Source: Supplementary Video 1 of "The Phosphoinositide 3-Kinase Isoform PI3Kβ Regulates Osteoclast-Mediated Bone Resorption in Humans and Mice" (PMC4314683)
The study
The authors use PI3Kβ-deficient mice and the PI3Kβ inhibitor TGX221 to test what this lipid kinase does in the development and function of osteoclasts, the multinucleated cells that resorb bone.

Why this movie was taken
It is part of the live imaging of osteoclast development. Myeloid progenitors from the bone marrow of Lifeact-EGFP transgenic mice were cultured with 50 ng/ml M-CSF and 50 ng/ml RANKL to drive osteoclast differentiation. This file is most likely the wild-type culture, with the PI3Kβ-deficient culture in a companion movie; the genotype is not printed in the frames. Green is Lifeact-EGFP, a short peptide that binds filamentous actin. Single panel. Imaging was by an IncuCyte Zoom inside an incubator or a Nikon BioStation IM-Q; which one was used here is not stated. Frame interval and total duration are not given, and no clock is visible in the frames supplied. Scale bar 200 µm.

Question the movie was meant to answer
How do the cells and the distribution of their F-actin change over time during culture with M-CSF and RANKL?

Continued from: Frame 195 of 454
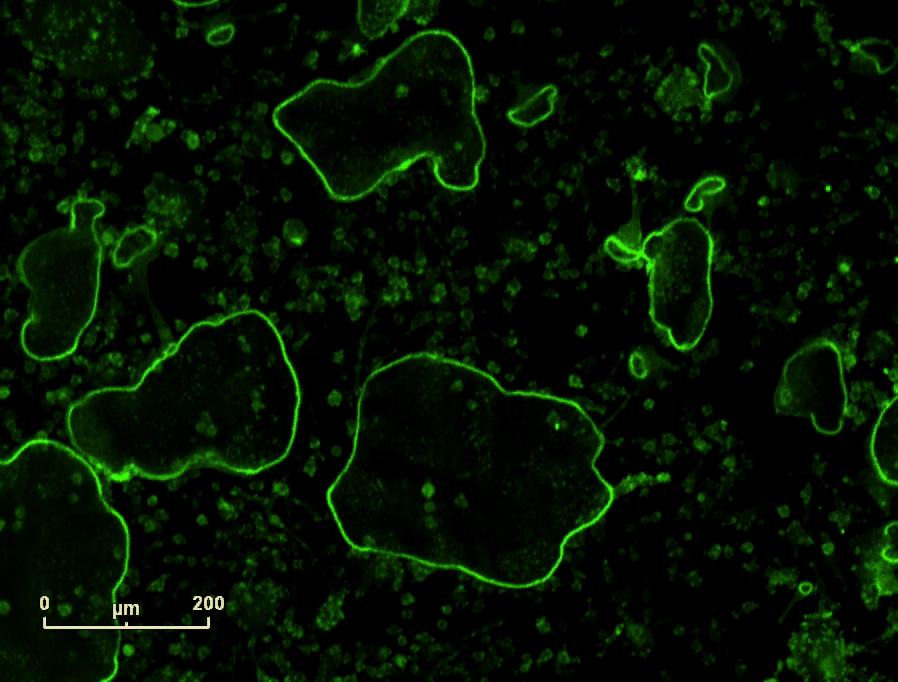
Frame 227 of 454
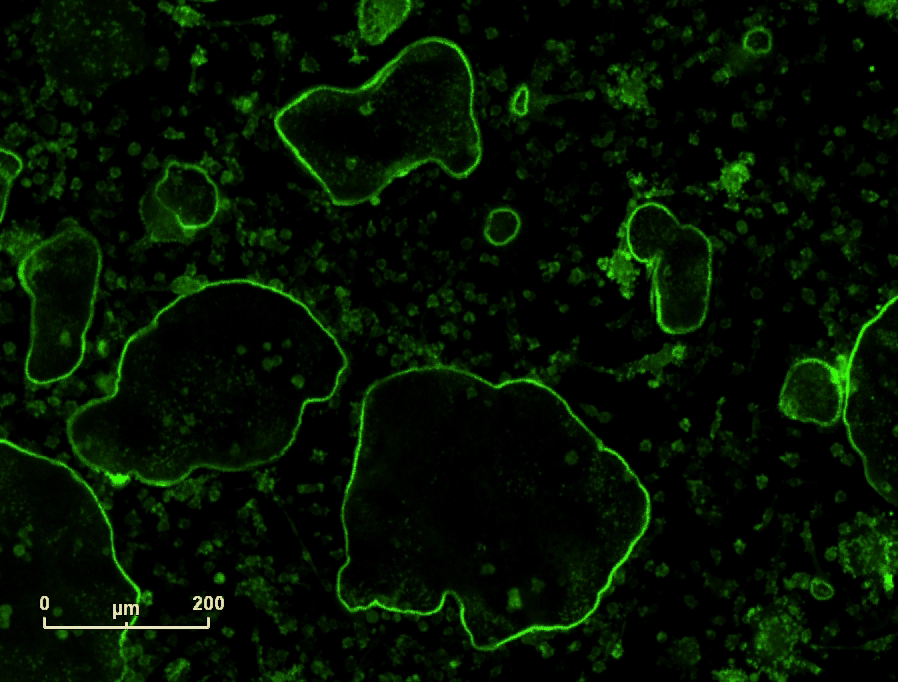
The giant osteoclast first finishes taking up the slender punctate cell at its right tip, then enlarges by spreading. The cell keeps shortening until no outside part is left, and the belt advances through its place without a lasting gap, so it has probably fused, although being overrun would look similar. A square lobe with a small knob then pushes out there and is smoothed over, bringing the giant cell to about 370 µm wide. Fine puncta lie behind this front, probably podosome clusters brought in by the partner or not yet cleared. The lower-left oval cell also advances, to about 340 µm, without any large neighbour visibly disappearing.

Smaller cells remain labile. The ring cell above the belted osteoclast right of centre loses its ring to puncta, re-forms it, then loses it again, staying separate throughout. The neighbour at that osteoclast's upper left likewise becomes punctate and stays outside, while the osteoclast extends a belted lobe past it.

At far right, a large belted cell meets the open-arc cell, which compacts and closes its ring. The bright material between them is a group of small cells squeezed into the gap rather than F-actin of a fusion contact, and the two belts stay separate.

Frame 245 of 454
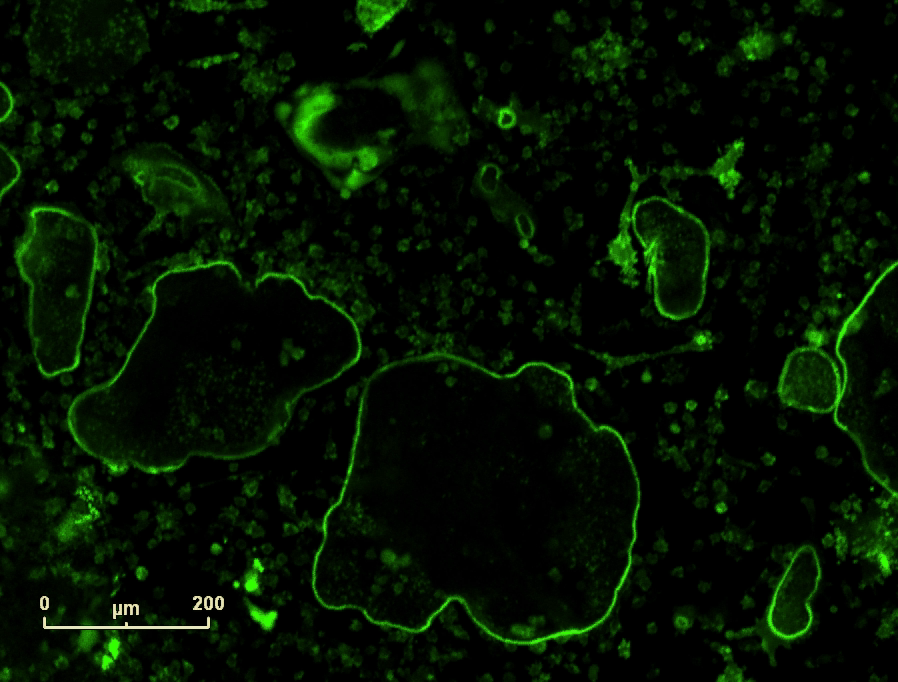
Belted osteoclasts abruptly lose their spread organisation, showing that even a large, closed podosome belt is not a permanent state. The larger cell at the lower-left corner goes first: its belt thickens and blurs, then within a few frames only bright clumps remain. The upper osteoclast follows, starting at its right end. F-actin there gathers into a thick, blurred mass while the left belt stays sharp, then the left side contracts into a broad crescent. Almost together with it, a smaller ring-bearing cell between the upper and far-left osteoclasts blurs into a diffuse patch. A punctate cell below the oval cell had already shrunk to a bright clump, so collapse is not restricted to large or belted cells. Retraction from one end to the other suggests local adhesion loss followed by actomyosin contraction; the blur fits a cell rounding up out of focus. Mature osteoclasts are known to die by apoptosis in culture, so death is likely, but no death marker confirms it.

Elsewhere remodelling continues. The lower-right ring grows to about 110 µm long, while one beside the upper osteoclast stretches and pinches into two. The giant cell keeps its belt, advancing on its left.

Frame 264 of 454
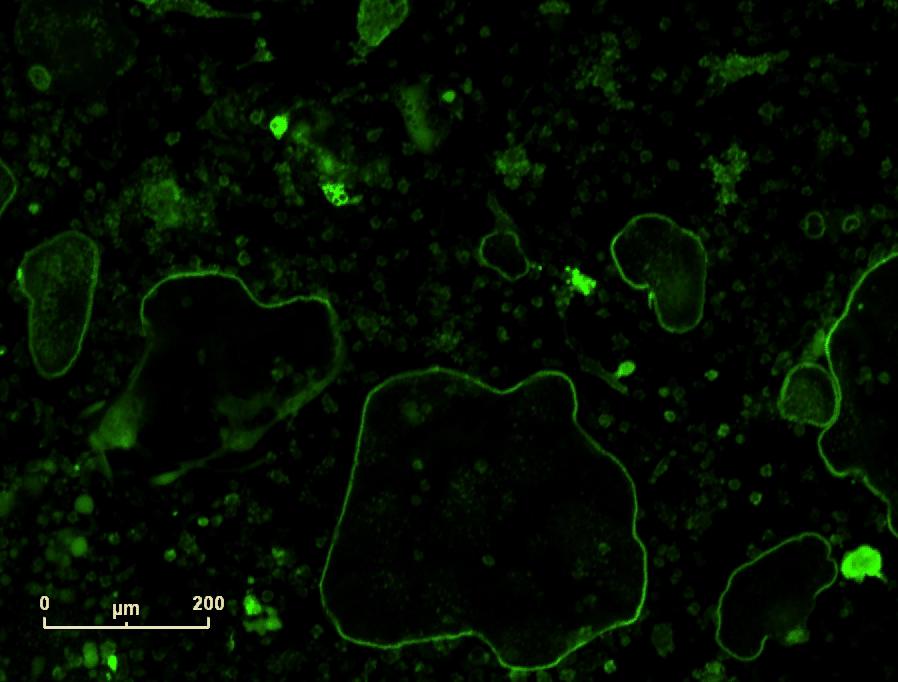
Another belted osteoclast, the oval cell beside the giant one, now begins to collapse. Its belt stays continuous at first, then within a few frames the lower margin blurs into thick masses and trailing strands, while the upper belt remains sharp. This again suggests adhesion fails locally before the cell contracts. The upper osteoclast never re-spreads; it shrinks to bright fragments, making death more likely than reversible retraction, though still without a death marker.

Cells without belts fail as well. The punctate cell touching the belted osteoclast right of centre condenses into a bright clump, then separates, so that contact ended without fusion. A slender cell below it and a punctate cell beside the lower-right ring also shrink to compact bright bodies. Belt maturity is therefore not a requirement for collapse.

Collapse is not universal. The giant cell keeps its belt at about 385 µm wide, and the lower-right cell expands its ring to roughly 190 µm long, leaving a gap below. In the two-ring cell, one ring shrinks and vanishes as the other enlarges, perhaps because they compete for podosome components.

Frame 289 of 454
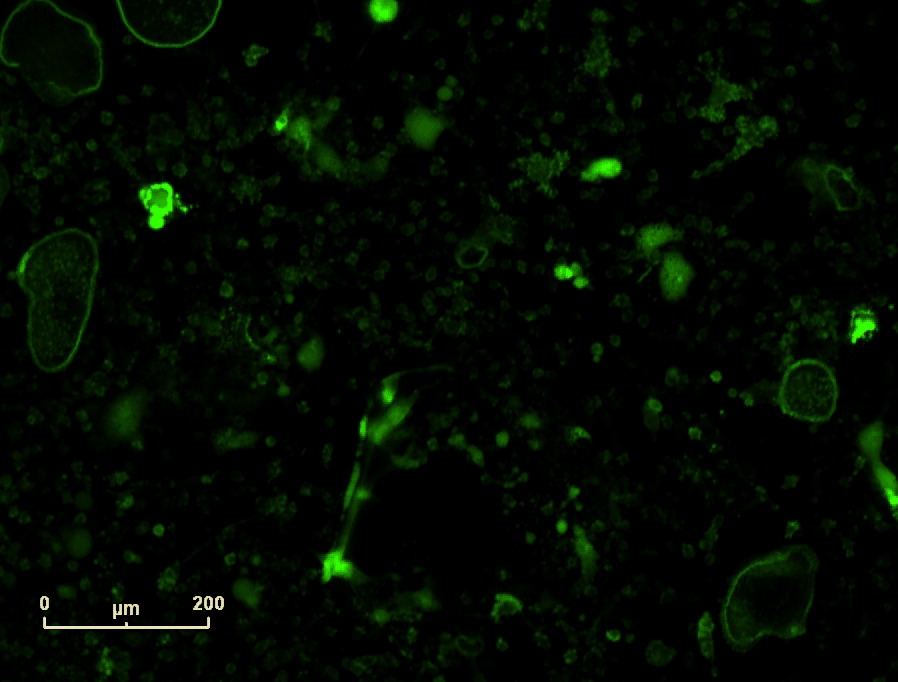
The giant osteoclast now collapses, so neither great size nor a long-lived belt protects these cells. Its lower-right margin thickens first, then the right side breaks into clumps while the left belt stays sharp; soon only a taut strand with bright F-actin masses remains. This again suggests that local adhesion loss lets the cortex contract toward the last anchored edge. The oval cell has also shrunk to scattered remnants, and the belted osteoclast right of centre rounds into blurred bodies just before the giant cell breaks.

The large far-right osteoclast blurs and breaks up at about the same time as the giant cell, but the small belted cell pressed against it keeps its ring of about 70 µm, and the far-left osteoclast keeps its belt. Collapse is therefore probably decided cell by cell, perhaps with age or size, though such clustering in time also fits a shared stress. Death remains likely but unmarked. The whole field dims over this period, so a fainter belt alone should not be read as F-actin loss.

Belt formation continues: the small upper-left ring expands from about 30 to 120 µm as its punctate body disappears. The lower-right cell closes its gap, then shrinks slightly with a blurred, doubled edge, possibly early retraction.

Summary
M-CSF and RANKL turn small bone-marrow precursors into osteoclasts, and Lifeact-EGFP shows their F-actin being reorganised. At frame 1 most cells are 10–15 µm precursors with cortical actin, alongside some larger, already elongated or punctate cells. Through frames 27–44 large cells move as units and carry scattered puncta, probably small podosome clusters, and the first small rings come and go. From about frame 58 rings widen, split or disperse. Some mature into closed peripheral belts by frames 98–143, probably because podosomes assemble outside and disassemble inside, as known from other osteoclast work. Cells enlarge by probable fusion, clearest at frames 165–177 when two belts open into one outline, and by spreading, to about 385 µm (frame 264). From about frame 230 onward cells collapse one after another, belted and punctate alike, the giant cell by frame 289. Death is likely but unmarked. Smaller cells still form belts then, so the culture is not synchronised. Frames 290–454 only repeat frame 289 and add no biology.

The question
The movie answers the descriptive question clearly, but only in frame numbers because no interval is given. F-actin moves from the precursor cortex (frame 1) to scattered puncta with a few transient rings (27–44), unstable rings (58–78) and continuous belts with little interior actin (98–195), then to dense clumps during collapse (from about 230). Fusion is supported only partly, best at frames 165–177, because neither membranes nor nuclei are labelled. The movie alone cannot show what PI3Kβ does, and its genotype is not printed. The companion culture file helps: it also makes large punctate cells over about 290 frames, but a ring count that found many closed belts here found none there through frame 240. If it is the PI3Kβ-deficient culture, the missing step is the gathering of podosomes into belts. This fits the labelled inhibitor movies, where the belt persists with vehicle but gives way to puncta with TGX221.

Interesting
Fusion is selective. The lower-left belted cell touches a punctate neighbour from about frame 98 but probably absorbs it only by frame 195, while a belted neighbour stays separate. Fixed-cell work also argues that osteoclasts choose partners that differ in maturity (PMC4048669). Confidence is moderate; mixing cells with two cytoplasmic labels plus a nuclear marker would test it.

Puncta fade in a partner before the belt reaches it (frames 78–98 and 177–195), and one ring may grow as another fades in the same cell (69–78 and 245–264). Both could mean that podosome components are shared and limited. Confidence is low to moderate, since touching cells could mimic this. Ablating one ring, with a membrane marker present, should make the other grow if they compete.

Collapse of large cells begins at one end while the opposite belt stays sharp (frames 227–289), and some smaller belted cells survive. Local adhesion failure followed by contraction may be responsible, before or during death. Punctate cells collapse in the same period, so a shared culture stress is possible. Confidence is high for the pattern and low for the cause. Caspase and integrin reporters would show the order, and caspase or ROCK inhibitors would separate death from contraction.

